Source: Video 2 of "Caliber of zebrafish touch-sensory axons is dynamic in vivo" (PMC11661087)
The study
The authors label single Rohon-Beard neurons, touch-sensing neurons whose branched peripheral axons grow in the skin, in living zebrafish embryos. They use super-resolution microscopy to measure axon caliber (cross-sectional diameter) at different places and times.

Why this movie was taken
It is a time-lapse of the proximal part of one peripheral axon arbor, including its most proximal branch points, in the tail of an anaesthetised embryo mounted in agarose. Embryos carrying Isl1[ss]:Gal4, UAS:dsRed were injected with UAS:egfp-caax to label few neurons. The signal shown appears to be the membrane marker EGFP-CAAX, in inverted grey (darker means brighter fluorescence). Single panel; Airyscan imaging at about 28°C, one frame every 5 min. The printed clock gives hours post-fertilization (hpf), from 28.970 to 30.220. Scale bar 5 µm. The arbor can drift in the field. No experimental perturbation is described.

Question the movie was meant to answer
Over about an hour, does the width or shape of the axon segments stay the same or change, and if it changes, where and how?

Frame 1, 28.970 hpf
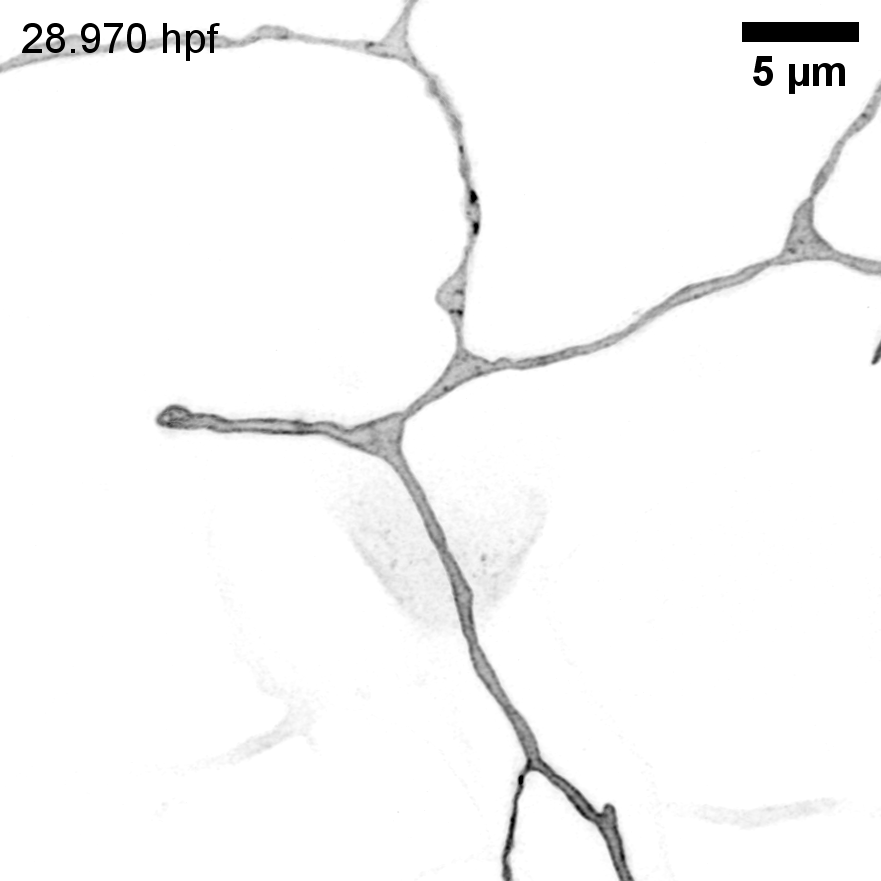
A single Rohon-Beard neuron, whose cell body lies in the dorsal spinal cord, has spread its touch-sensing peripheral axon through the tail skin, and we are looking at the first forks of that arbor. At about 29 hpf such arbors are still growing. In zebrafish larvae these axons cross the matrix under the skin and branch between its two epithelial layers, the outer periderm and the inner basal cells (PMC8200473), and they carry touch-evoked spikes toward the spinal cord. Caliber matters because it affects conduction speed and the room available for microtubules, organelles and transport. EGFP-CAAX coats the plasma membrane, so the wider segments appear as two edges around a paler core, and their width can be measured directly.

The arbor starts out with uneven caliber. The stem is typically about 0.7 µm across and the segment toward the opposite fork about 0.5 µm, but the axon flares into triangular webs, roughly 1.4–1.8 µm at the clearest forks, where branches meet. The ascending branch is especially irregular, with a side swelling about 3 µm beyond its fork and compact, membrane-rich spots farther along, possibly vesicles or folded membrane. One process ends in a rounded tip beside the central fork; it could be a short branch or the parent axon leaving the imaged depth. The faint wedge behind the stem is probably another, weakly labelled cell. One frame cannot say whether these widths are fixed or passing, which is what the time-lapse tests.

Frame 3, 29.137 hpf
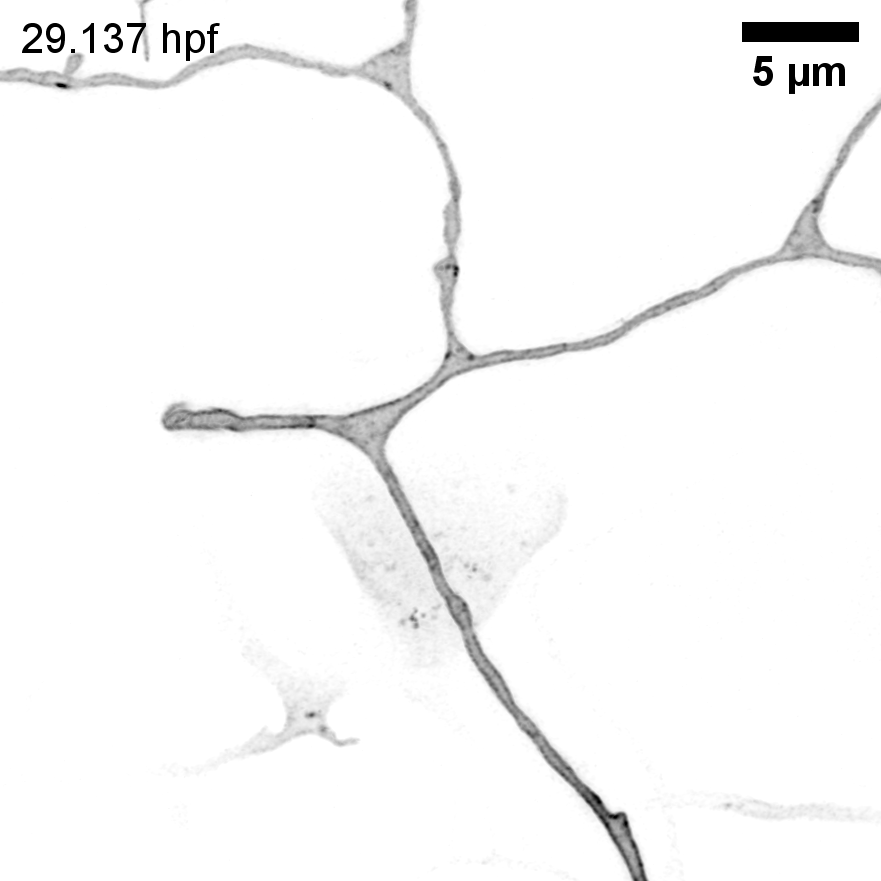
The neuron is pruning and reshaping its arbor within minutes, even this close to the parent axon. The thin lower branch, about 5 µm long in view, was gone by 29.053 hpf. The stem kept a bend at its base, then ran nearly straight by 29.137. That order fits a branch that retracted and stopped pulling sideways on the stem, letting axonal tension straighten it. Retraction probably involves local loss of microtubules and actomyosin contraction, though neither is labelled, and a break or a shift out of the imaged depth remains possible.

Caliber is also locally plastic. The ascending branch lost the compact bright spots along its shaft, while its side swelling kept a width of about 1 µm and moved outward, from nearly 3 to nearly 4 µm beyond the fork. A second, lower swelling lay at about 5.6 µm. This fits a small volume of cytoplasm and membrane sliding along the axon, perhaps with organelles, more than a swelling that simply deflates. The web at the base of this branch narrowed while the web at its far fork broadened. The stem formed a small bump that was gone 5 min later, and carried a swelling about 8.5 µm from the central fork, near one present at the start. The rounded-ended process barely changed length, so its identity is unresolved.

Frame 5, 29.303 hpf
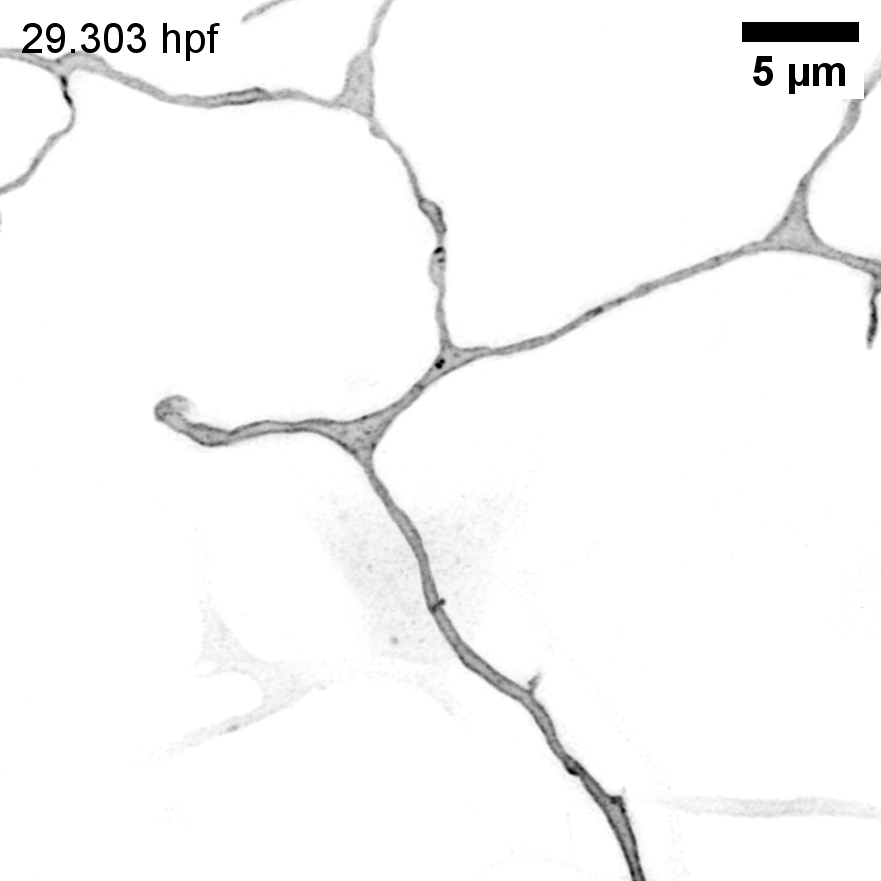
The neuron is now adding processes while its existing segments keep changing caliber. On the far upper branch, a side process absent at 29.137 hpf reaches roughly 6 µm by 29.220 and runs past the field edge by 29.303. It leaves near an earlier stub and membrane-rich spot, so it is probably a new collateral driven by actin and then microtubule entry, unless an existing branch shifted into the imaged depth. The stem extends two short filopodium-like spikes, one where a swelling about 8 µm from the central fork first narrowed to a compact membrane-rich spot.

The stem also becomes wavy again although its ends barely move, so the earlier straightening was not lasting and its link to branch loss is weaker. On the ascending branch, the inner swelling holds its place about 4 µm out and narrows from about 1.0 to 0.7 µm, while the lower swelling at about 6 µm widens to a similar size, leaving two beads. Contents may have passed from one to the other, though no flow is labelled. Bright puncta now sit in the web at its base. They may be transported endosomes, but 5-min sampling cannot track them. The branch-point webs change shape but persist. The rounded process hooks and fades at its tip, favouring an axon leaving the imaged depth.

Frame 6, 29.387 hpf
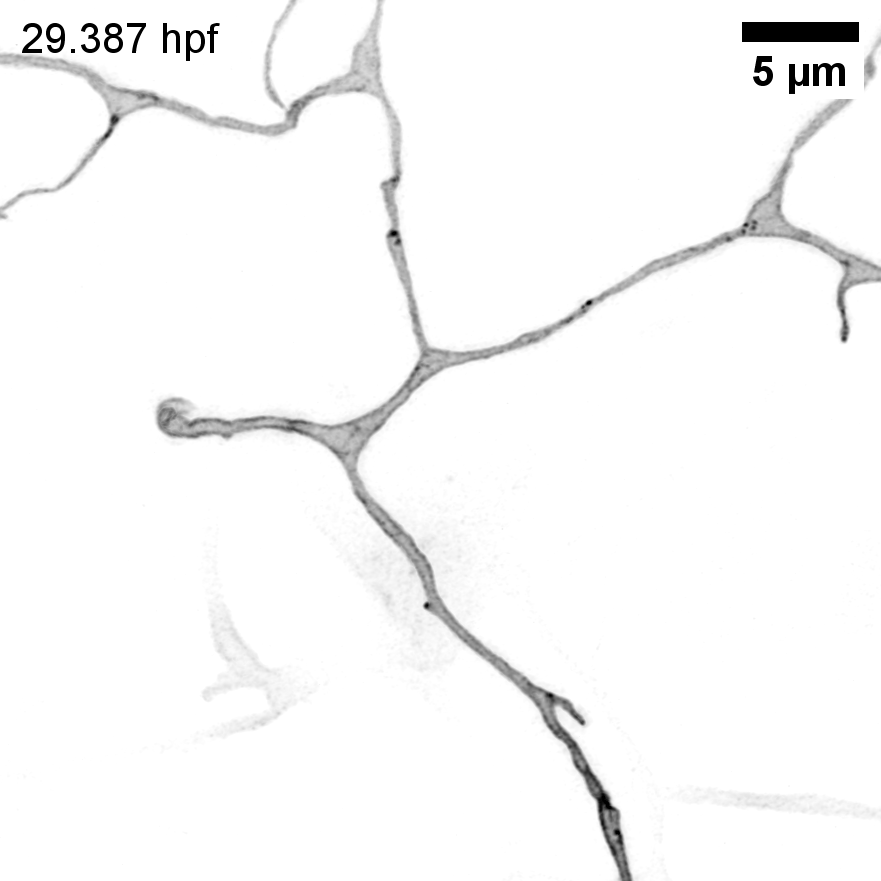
The neuron is turning a brief protrusion into a side process while swellings move along a neighbouring segment. On the stem, one of the two spikes appears to have extended to about 2 µm with a slight widening at its base, probably through actin-driven growth; its base lies about 1 µm farther from the central fork than before, so it either slid or is a new outgrowth beside the old one. The other spike leaves only a compact, membrane-rich spot. It is too early to say whether the longer process will be stabilised by microtubules.

On the ascending branch, the lower part is now straight and narrow, and both beads have shifted outward and shrunk: the inner one is a low swelling at about 5.3 µm with puncta at its outer end, and the outer one has moved from about 6.2 to 7.6 µm, where it forms a sharp step. These swellings were therefore moving along the axon rather than simply deflating in place. The puncta have left the basal web and others appear in the far web of the opposite branch, consistent with moving vesicles, though identity cannot be followed.

Branch points are mobile too. The new collateral straightens and its fork, now a broad web, sits about 2 µm nearer the next fork, as if tension were pulling it. Between them, the axon kinks where a thin process now meets or crosses it.

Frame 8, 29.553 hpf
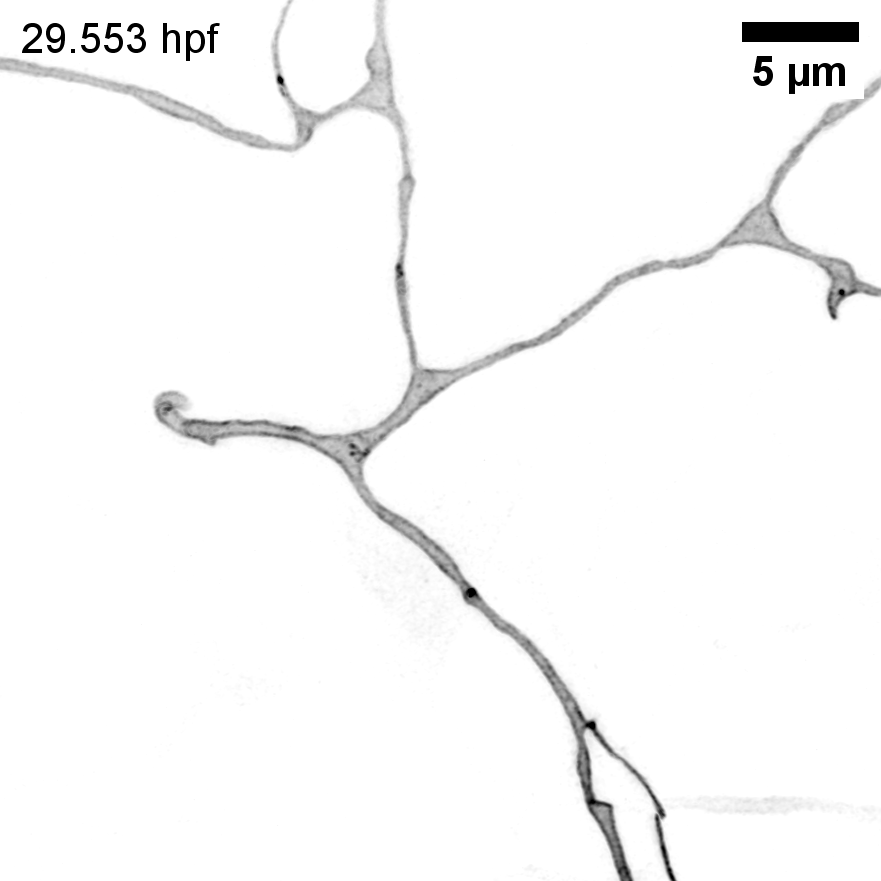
The neuron extends one young branch while withdrawing others. The stem's side process grows from about 2 µm to nearly 5 µm by 29.470 hpf, led by a thin tip beyond a membrane-rich swelling, probably through actin-driven extension. By 29.553 it is still about 5 µm long, but its tip now lies against the end of a second thin strand that enters from the field edge, where a speck already lay at 29.470. Together they span nearly 8 µm, so the neuron may be meeting another process rather than simply lengthening, although a brief movement during scanning could also break one strand into two. Its base sits about 15 µm from the central fork, close to where the lost lower branch left the stem. The sharp step in the stem beside it is a swelling about 19–20 µm from the central fork that has been there since the start.

The new collateral on the far upper branch is gone by 29.470, so it was not stabilised. Its web becomes an elongated swelling, which then thins and shifts, suggesting the axon absorbed its contents. A short process beyond the opposite fork also retracts into a widened base.

The thin process that met or crossed the axon now joins through a small web, favouring a true branch. The outer bead on the ascending branch moves on to about 8.5 µm. Puncta gather in the central web, consistent with vesicles pausing there, while the three main forks persist.

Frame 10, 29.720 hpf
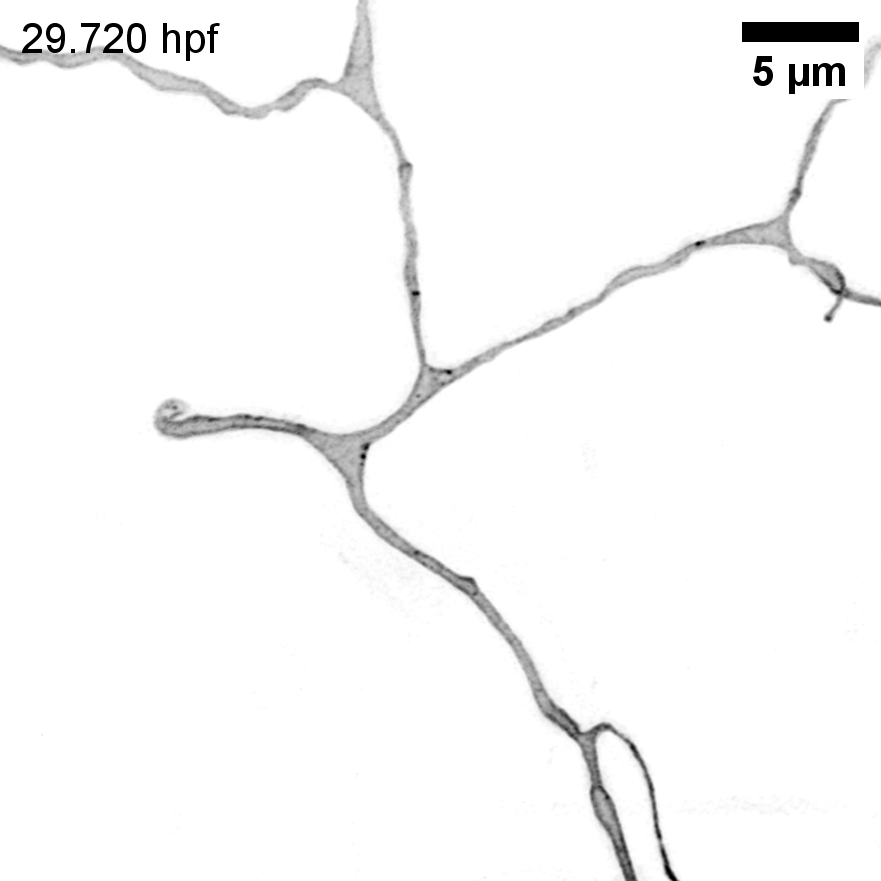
The neuron still holds its newest stem branch while removing another. By 29.637 hpf the side process and the strand it met form one continuous thin line, nearly 8 µm long in view, with a bead partway along. By 29.720 the bead has gone and the process meets the stem through a small web, where the stem now bends toward it. This suggests that the branch pulls on its base and that membrane and cytoplasm are filling the junction, an early version of the older forks; microtubule entry is plausible but unlabelled. The stem swelling just below it, 19–20 µm from the central fork and about 1 µm wide, remains in place.

Near the far upper fork, the process that had joined through a web is gone by 29.637, leaving a kinked, swollen axon that relaxes into shallow waves by 29.720, probably slack after its pull was lost.

The forks persist but reshape. The far opposite web stretches along one arm and narrows from about 1.6 to 1.2 µm, its largest change so far, and the far upper web lengthens too. Puncta remain in the central web, then line one edge, consistent with vesicles lingering there. On the ascending branch, the outer swelling stays about 9 µm out while a bright punctum lies nearer the fork than before. The short process beyond the opposite fork survives and thins, so its earlier retraction was incomplete.

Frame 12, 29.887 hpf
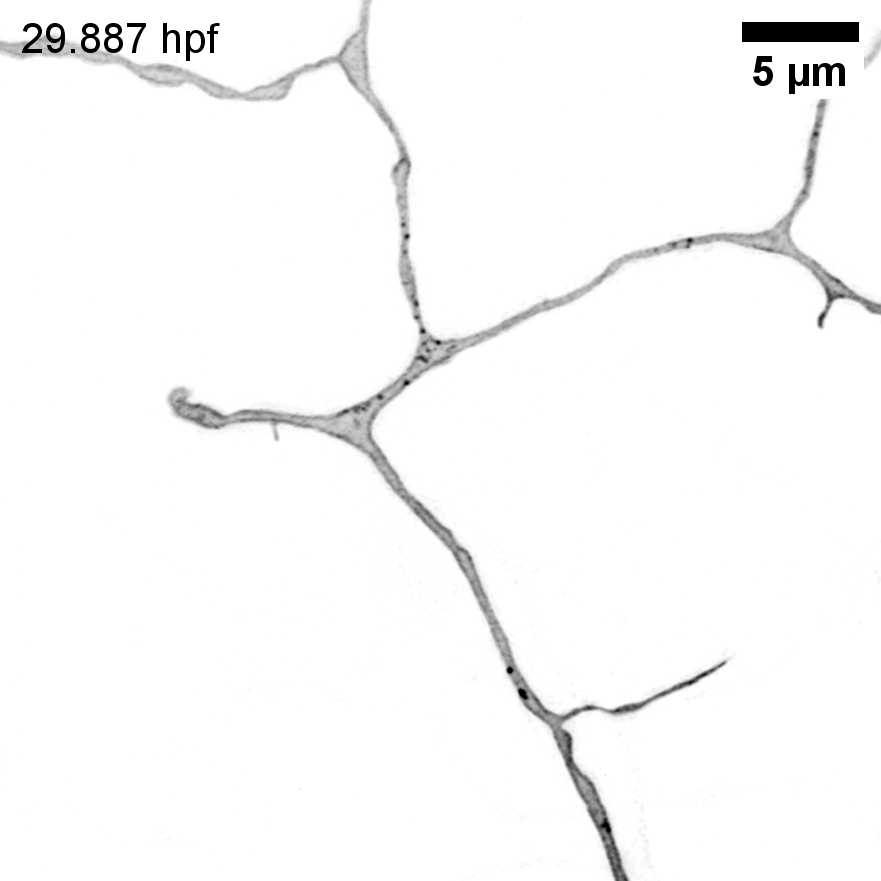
The neuron retracts its newest stem branch and regrows it in another direction. The process, about 8 µm long in view, is a hooked stub of under 2 µm by 29.803 hpf. By 29.887 it extends about 8 µm away from the stem rather than alongside it, at least 1.3 µm per minute. The base survives, suggesting a lasting site of actin-driven outgrowth; loss of adhesion to the skin could explain the collapse, and so could separation from the strand it had lined up with.

The stem straightens as its sideways bend relaxes, fitting released pull, although scattered waves elsewhere shift too. The swelling below the branch narrows and lengthens. Other brief protrusions show that outgrowth is not confined to one site: a short spike on an axon beyond the opposite fork at 29.803 is gone by 29.887, when a fine spike appears on the rounded process.

Membrane-rich puncta gather at the base of the ascending branch, then spread along its lower part, through that fork and the neck to the central web, and along the adjoining segment. Larger ones appear in the stem 2–3 µm from the branch, on the side of the central fork. This fits vesicle traffic, perhaps supplying or recovering membrane; in these neurons endosomes are known to be carried to axons and branch points (PMC5397401). The far opposite web stays narrow, and the main forks persist.

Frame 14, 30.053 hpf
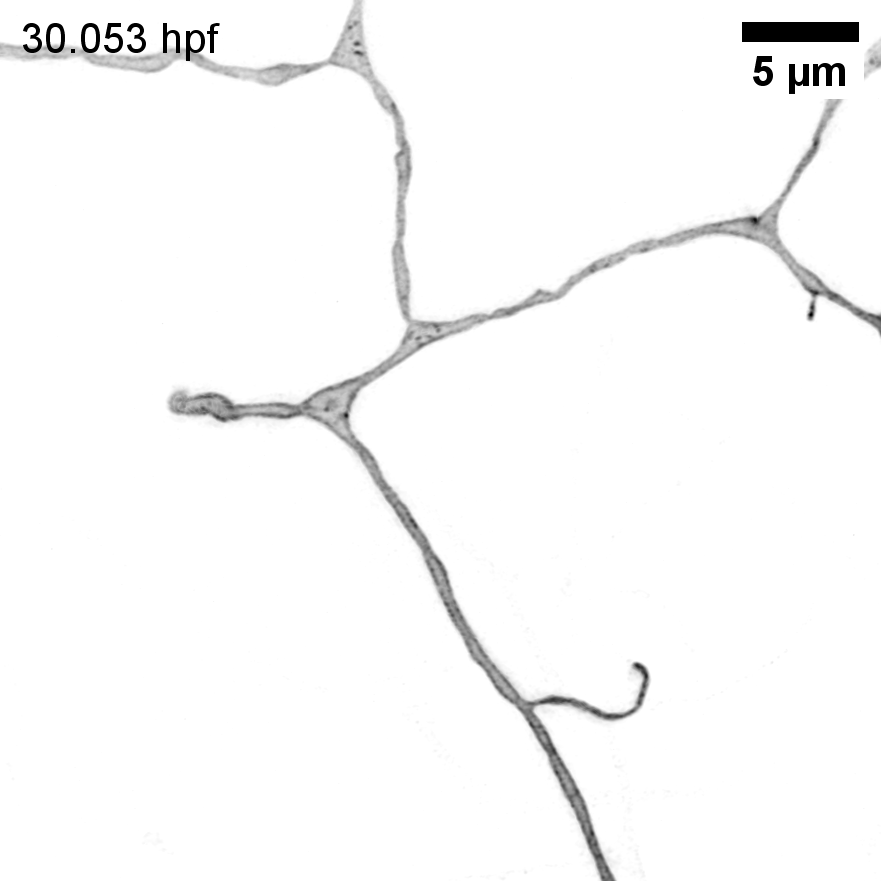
The neuron stops advancing its stem branch and bends it instead, while its stem becomes smoother in caliber. From its fixed base the branch shortens from about 8 µm to a contour of 6–7 µm, and its outer part swings toward the central fork by 29.970 hpf and ends in a hook at 30.053. It survives as a more even strand, probably with its tip turning or losing adhesion while the shaft goes slack; microtubule support remains unproven.

The broad stem swelling below the branch thins from about 0.8 to 0.7 µm, and the large puncta beside it disappear. At 29.970 the stem still has small swellings and membrane-rich spots nearer the central fork, although the tissue moved during that scan and blurs some outlines. By 30.053 it is straighter, and its width away from the branch varies by about 0.07 µm (standard deviation) compared with 0.10 µm at 29.887. Passing cargo or cytoplasm could do this, though 5-min sampling cannot link the bulges.

Puncta leave the lower ascending branch and appear in its far web, consistent with outward vesicle traffic but not tracked. That branch narrows, then swells near its base, while the bulge about 8 µm along it persists. The short process beyond the opposite fork stays about 1 µm long, and all the main forks persist.

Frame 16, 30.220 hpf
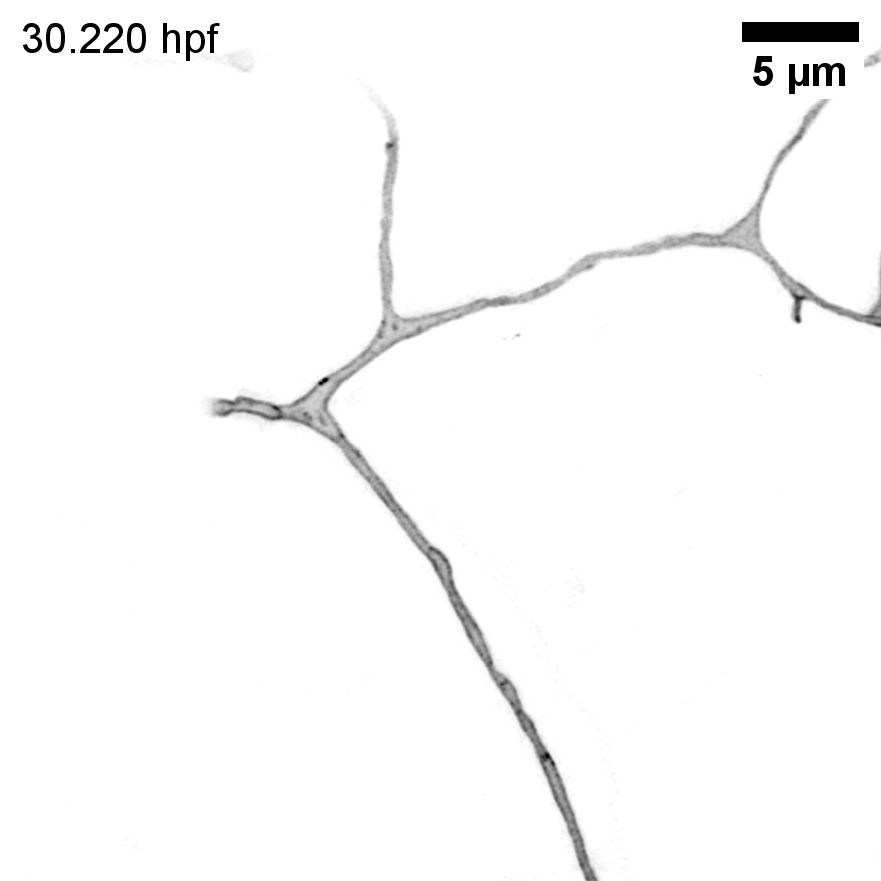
The neuron finishes dismantling its stem branch, so the more even strand at 30.053 hpf was not stabilised. The branch unhooks and shortens from nearly 7 µm to about 3.6 µm by 30.137, then is gone by 30.220. The stem now has a small swelling near the former base, with another bulge about 8.5 µm from the central fork, where bulges have come and gone before, and a membrane-rich spot nearby the old base. Away from the former branch its width still varies by only about 0.07 µm, so losing the branch did not make the stem as uneven as it was before 29.9 hpf. Absorbed membrane and cytoplasm may contribute to the swelling near the base, although similar swellings arose without branch loss.

The ascending branch makes a sharp bend near its far fork at 30.137, probably slack, while its swellings even out. The far fork then fades along with the end of the rounded process, fitting tissue leaving the imaged depth rather than pruning. Puncta cluster in the neck, then form a compact spot nearer the central web, possibly slow or paused vesicles.

Over 75 min, segment caliber fluctuates locally and young branches turn over, while the widened main forks persist as long as they stay in view.

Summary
A Rohon-Beard neuron spreads a peripheral axon through the tail skin to gather touch signals. EGFP-CAAX outlines its membrane, so axon width and shape can be followed together. From 28.970 to 30.220 hpf the neuron keeps the main framework of its proximal arbor while remodelling within it. A thin lower stem branch disappears by 29.053. A collateral on the far upper branch appears by 29.220 and is gone by 29.470. On the stem, a spike seen at 29.303 probably becomes the branch that is about 5 µm long at 29.470; it then lines up with a second thin strand, spanning about 8 µm, collapses to under 2 µm by 29.803, regrows to about 8 µm in another direction by 29.887, hooks at 30.053 and is gone by 30.220. Actin probably drives the outgrowth. Microtubule entry is needed to stabilise young branches (PMC9596160), so its failure, or lost adhesion, could explain the losses, but none of these is labelled. Meanwhile swellings form, move and fade, axons alternate between wavy and straight, and membrane-rich puncta, probably vesicles, gather and disperse.

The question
Axon segments change width and shape locally within 5–20 min, in at least three ways. First, swellings move: on the ascending branch the inner one goes from about 3 µm beyond the fork (28.970 hpf, 1.0 µm wide) to about 5 µm (29.387) as it flattens, and the outer one goes from about 5.6 µm (29.137) to 8.5 µm (29.553), then stays at 7.5–9 µm. Second, bulges come and go at one place, as on the stem about 8 µm from the central fork. Third, a longer stretch evens out: the stem's width varies by 0.10–0.14 µm (standard deviation, away from the side branch) up to 29.887 but by 0.06–0.08 µm from 29.970 to 30.220, as a lasting swelling 19–20 µm from the central fork thins. The webs at the forks also change outline, and the far opposite one narrows from about 1.6 to 1.2 µm by 29.720, yet they stay wider than the adjoining axon while in view. Typical widths barely change (about 0.6–0.7 µm in the stem, 0.4–0.5 µm toward the opposite fork), so I see no clear steady thickening or thinning of the whole arbor. The movie shows local fluctuation around a stable framework, in one neuron; 5-min sampling leaves the identity of moving swellings inferred, tissue movement blurs 29.970, and focus loss affects the far upper fork at 30.220.

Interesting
1. The neuron keeps the ascending fork 4.7 ± 0.3 µm from the central fork and 15.7 ± 0.3 µm from the far opposite fork, although the axons between them buckle and swell. The far upper fork is less steady, at about 12–14 µm from the ascending fork. Forks may be anchored to skin or held by balanced tension. Skin cells are unlabelled here and could also bend or squeeze the axons; in another movie of this study an axon over a dividing basal keratinocyte is beaded and kinked, then straight. Confidence is moderate for the spacing, low for the cause. Cutting one arm by laser, with skin cells labelled, would show whether the forks shift.

2. The stem branch regrows from the base left after its collapse (29.803–29.887 hpf), and that base, about 15 µm from the central fork, is close to where the first lower branch left the stem. The place could be a lasting actin nucleation site, or the regrowth simply an unfinished retraction. Confidence is high for regrowth, low for cause. Imaging F-actin and EB3 every few seconds would help.

3. Puncta cluster in fork webs (29.553 and 29.887 hpf), as if cargo pauses or is sorted where branches meet; endosomes are known to be carried to axons and branch points in these neurons (PMC5397401). Confidence is low, because 5-min sampling cannot track them and folded membrane could look similar. Fast imaging of Rab5, Rab7 or LAMP1 reporters, alongside the membrane marker, would identify them and test whether arrivals precede swelling.

